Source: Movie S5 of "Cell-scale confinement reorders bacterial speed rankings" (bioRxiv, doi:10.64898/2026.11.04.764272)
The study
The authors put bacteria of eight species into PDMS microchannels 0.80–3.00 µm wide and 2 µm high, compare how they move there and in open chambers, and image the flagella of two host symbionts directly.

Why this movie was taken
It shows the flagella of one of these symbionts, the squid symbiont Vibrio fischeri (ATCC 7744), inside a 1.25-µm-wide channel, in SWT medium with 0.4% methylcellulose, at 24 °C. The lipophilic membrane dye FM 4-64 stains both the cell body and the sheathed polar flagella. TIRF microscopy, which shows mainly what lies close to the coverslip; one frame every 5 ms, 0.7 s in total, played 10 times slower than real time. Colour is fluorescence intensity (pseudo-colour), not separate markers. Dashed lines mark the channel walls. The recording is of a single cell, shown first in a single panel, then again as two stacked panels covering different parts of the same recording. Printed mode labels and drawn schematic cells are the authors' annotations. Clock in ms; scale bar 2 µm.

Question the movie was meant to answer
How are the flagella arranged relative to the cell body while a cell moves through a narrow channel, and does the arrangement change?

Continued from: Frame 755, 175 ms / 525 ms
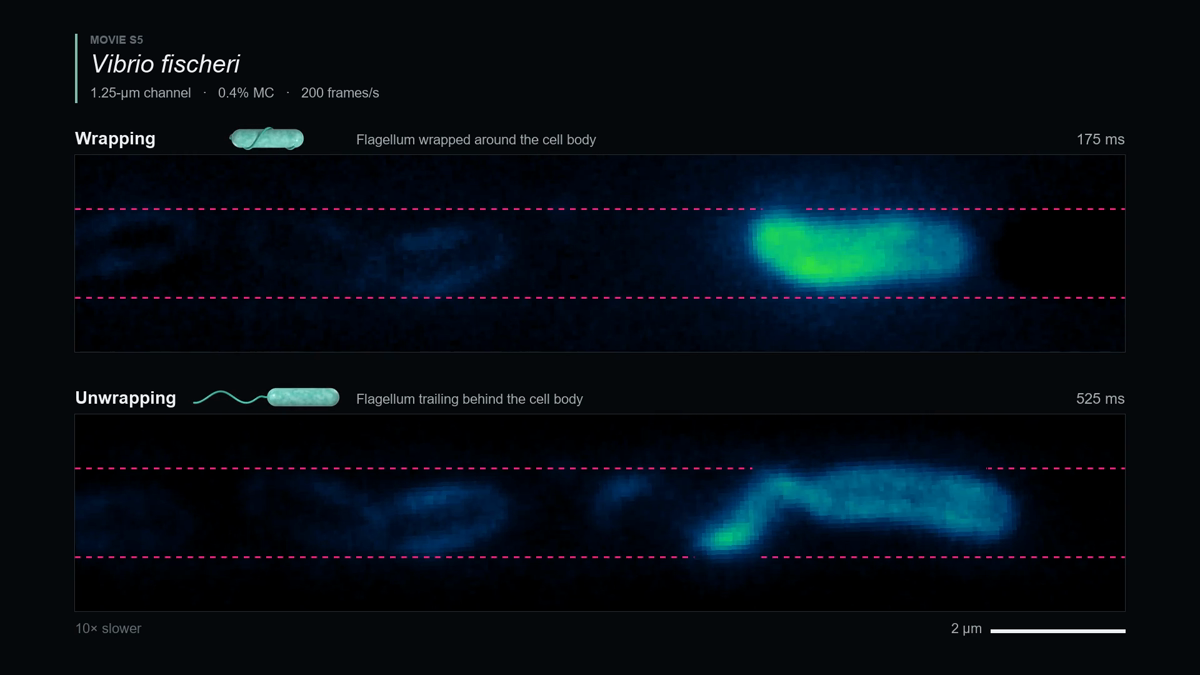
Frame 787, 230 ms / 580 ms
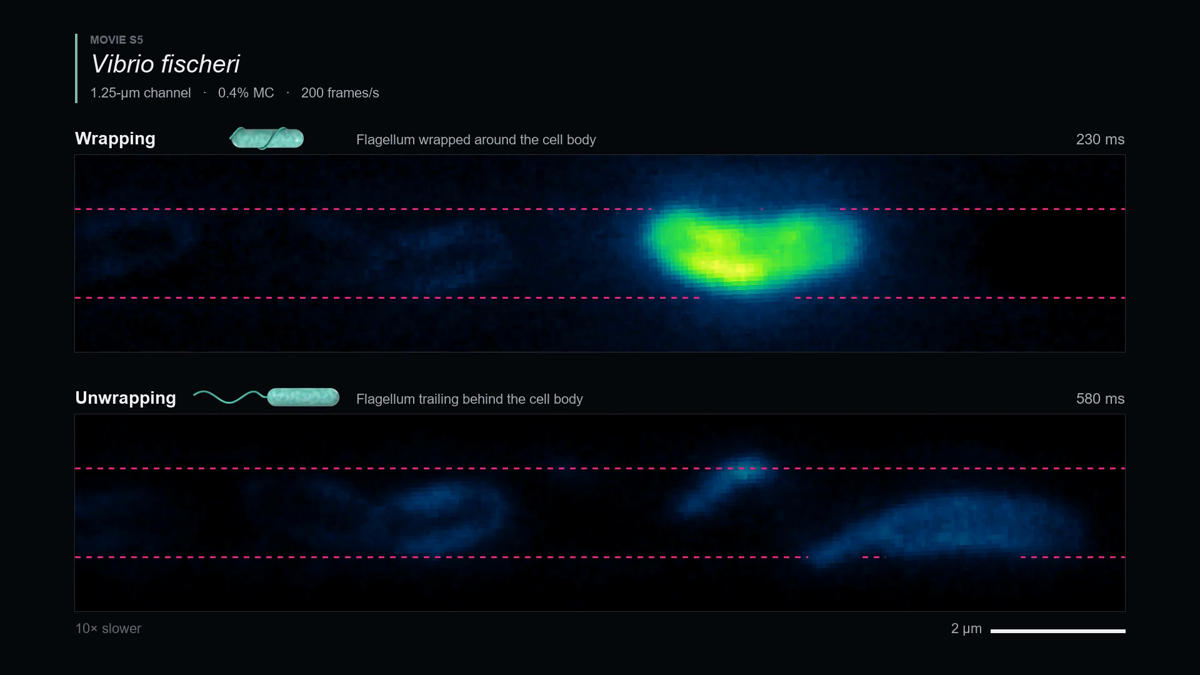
The *V. fischeri* cell now swims more slowly with its tuft trailing than it did while apparently wrapped. It covers about 1.0 µm in 55 ms (near 18 µm/s) in steady steps, against 1.6 µm (near 29 µm/s) in the wrapped run. The tuft slows too: a strand meets the rear pole at 525, 540 and 560 ms, so the interval grows from 15 to 20 ms, and at 580 ms the next join is not yet complete. Between joins the strands stand apart and move rearward, with one slant throughout. Slower rotation, from wall drag or weaker motor output, therefore probably explains the slower swimming; one run cannot rank the modes.

The rear pole swings along with the tuft: by 580 ms it tapers to the wall opposite the one the strand last met. This suggests that the rotating tuft makes the body wobble.

In the wrapped run, similar sagging poses recur at 175, 200 and 230 ms, with opposite band slants between. That suggests body roll about every 25–30 ms, or faster if turns were missed, supporting roll as the source of slant flips.

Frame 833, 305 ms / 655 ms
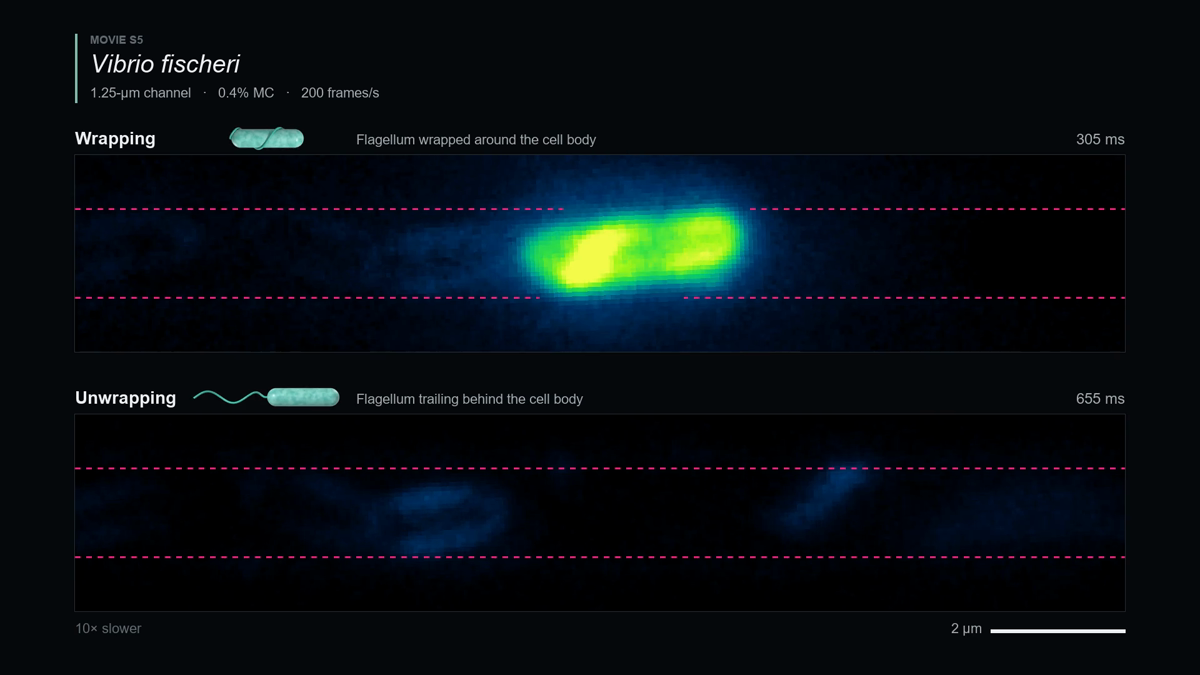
The *V. fischeri* cell brakes sharply only on reaching the bystander. Still apparently wrapped, it holds about 28 µm/s from 230 to 290 ms, then makes only 0.1–0.2 µm in 15 ms (near 10 µm/s), once its leading pole is about 0.3 µm from the bystander. Until then bright patches pass rearward along the body at 245–260 and 280–290 ms; from 295 to 305 ms the pattern shifts more slowly. Braking that close favours contact or squeezed fluid, which would also load the motors, although a motor change at that moment remains possible.

In the trailing run, the tuft joins the rear pole at about 590, 615 and 640 ms and stands apart at 600, 630 and 655 ms. Between joins its strands can be followed moving rearward frame by frame, so a turn now takes about 25 ms, against about 15 ms early in pushing. If the joined poses share one phase, their advance puts swimming near 20 µm/s, with no further slowing.

At 305 ms the wrapped bands slant like the free strand at 655 ms and lie a similar 1.7 µm apart. The tuft probably kept its handedness, so motor reversal alone could reverse its thrust, as in *P. putida*, whose bundle is left-handed both when wrapped and when pushing (PMC5711944).

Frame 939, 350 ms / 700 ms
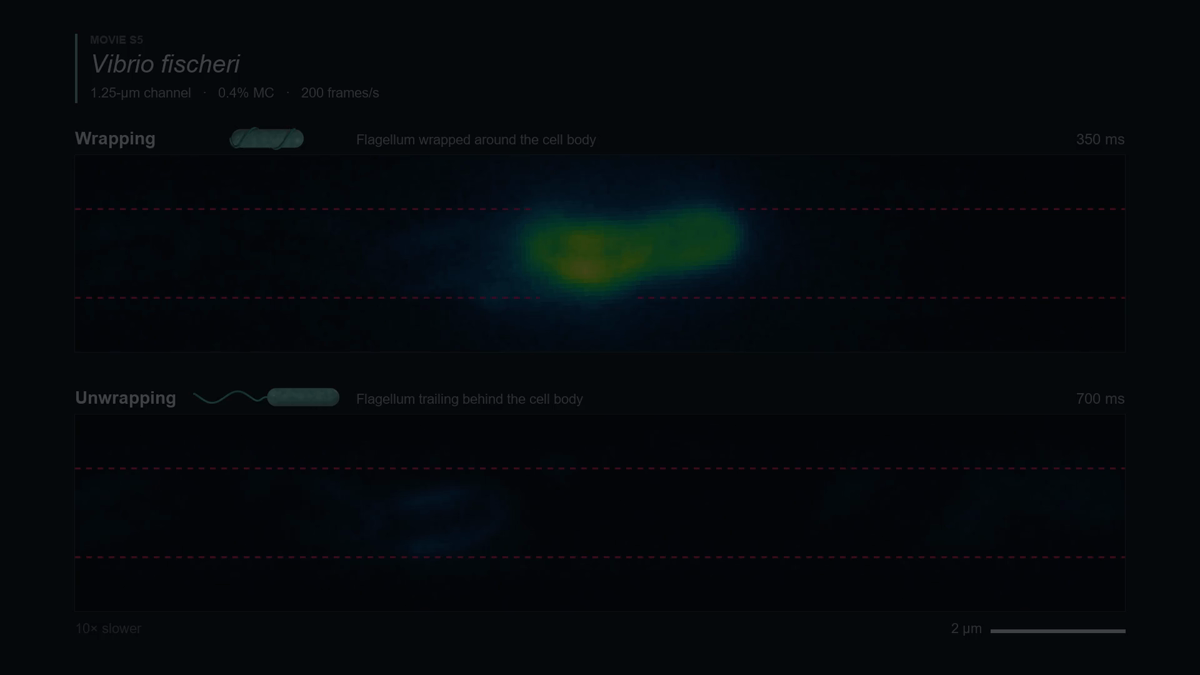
The *V. fischeri* cell has stalled against the bystander, and its rotation has almost stopped too. It gains about 0.1 µm by 335 ms and loses a similar amount by 350 ms. From about 310 to 335 ms the body keeps one sagging pose and its FM 4-64 bands stay in place, although a full roll had taken about 25 ms. The motors had therefore probably stopped, been stalled by load, or slowed greatly, perhaps while reversing; the reversal itself cannot be timed. The pose changes again only gradually after that.

The oblique band seen in the far half at 305 ms is weak by 315 ms and gone by 335 ms, while the flagellated half stays bright. This may be the last slow turn of the wrapped tuft, or a change in tilt. The faint patch between the flagellated pole and the wall appears at about 340 ms and grows to 350 ms, which favours flagella starting to leave the body near their base, where unwrapping also begins in *P. putida* (PMC5711944).

In the trailing run, a strand at 685 ms lies about 1.8 µm beyond its 655 ms position, roughly one helix turn and far more than the cell could swim: it is the next turn, and each strand itself moves rearward while in view. After that the clocks hold and the signal fades out.

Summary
*Vibrio fischeri* swims with a polar tuft of sheathed flagella, turned in *Vibrio* by sodium-powered rotary motors (PMC6814793). A tuft can push from behind or, as known in other polarly flagellated bacteria and reported for this symbiont, coil around the body so that the cell advances like a screw.

From 0 to about 290 ms one cell ran along the channel at 28–30 µm/s with no free filament, while oblique FM 4-64 bands passed rearward along its body, as expected of a wrapped, turning tuft. It braked about 0.3 µm from an unmoving bystander. From about 310 to 335 ms neither the cell nor its bands moved noticeably, so rotation had nearly stopped. From about 340 ms flagella began to emerge from the pole that had been leading, forming a kinked process by 385–390 ms as the cell backed away.

With the tuft trailing as a wall-to-wall helix whose turns travelled away from the body, it swam at 25–30 µm/s, then near 18–20 µm/s after about 500 ms, without rewrapping before 700 ms. Motor reversal, keeping the helix's handedness, probably drove the switch, but the motors' rotation was not seen directly.

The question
The movie answers partly: the change of arrangement is clear, the wrapped geometry less so. Trailing is shown directly, by the kinked process at 385–390 ms, the wave at 450 ms, and separate strands behind the body at 520–655 ms.

Wrapping is inferred from the absence of free filaments between 0 and 305 ms, bands that travel rearward along the body, paired same-slant bands at 295 and 305 ms, and later emergence of the tuft from the formerly leading pole. Body roll, uneven illumination and uneven distance from the coverslip also shape those bands, so individual turns cannot be counted. The authors' drawing is their interpretation. This is one cell and one switch, so frequency and dependence on confinement remain open.

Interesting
1. The cell stalled at the bystander, its rotation nearly stopped for about 25 ms, and it then reversed. Contact might load the motors and favour reversal, or a spontaneous switch might have coincided. Confidence in the pause is fairly high, in a causal link low. Compare reversal rates at obstacles and in empty channels, including mutants with the chemotaxis switch locked.

2. The trailing tuft turned about every 15 ms at first and about every 25 ms later, and the cell slowed with it, advancing about 0.4–0.5 µm per turn. Body poses recurred about every 25 ms in the wrapped run, suggesting roll against the flagella. Confidence in the rearward direction of the turns is fairly high, in the rates moderate, because 5 ms sampling may miss whole turns. Image at 1,000 frames per second or more, with a fiducial mark on the body and a separate flagellar label.

3. Propulsion grew as the tuft came free: the cell moved only about 0.3 µm between 350 and 400 ms, then reached roughly 30 µm/s. The first flagella appeared beside the flagellated pole, as in *P. putida*, where unwrapping starts with a loop near the flagellar base (PMC5711944). Thrust may need a free helix. Confidence is low to moderate, since release from the bystander could contribute. Image many switches away from obstacles, tracking wrapped length and speed together.

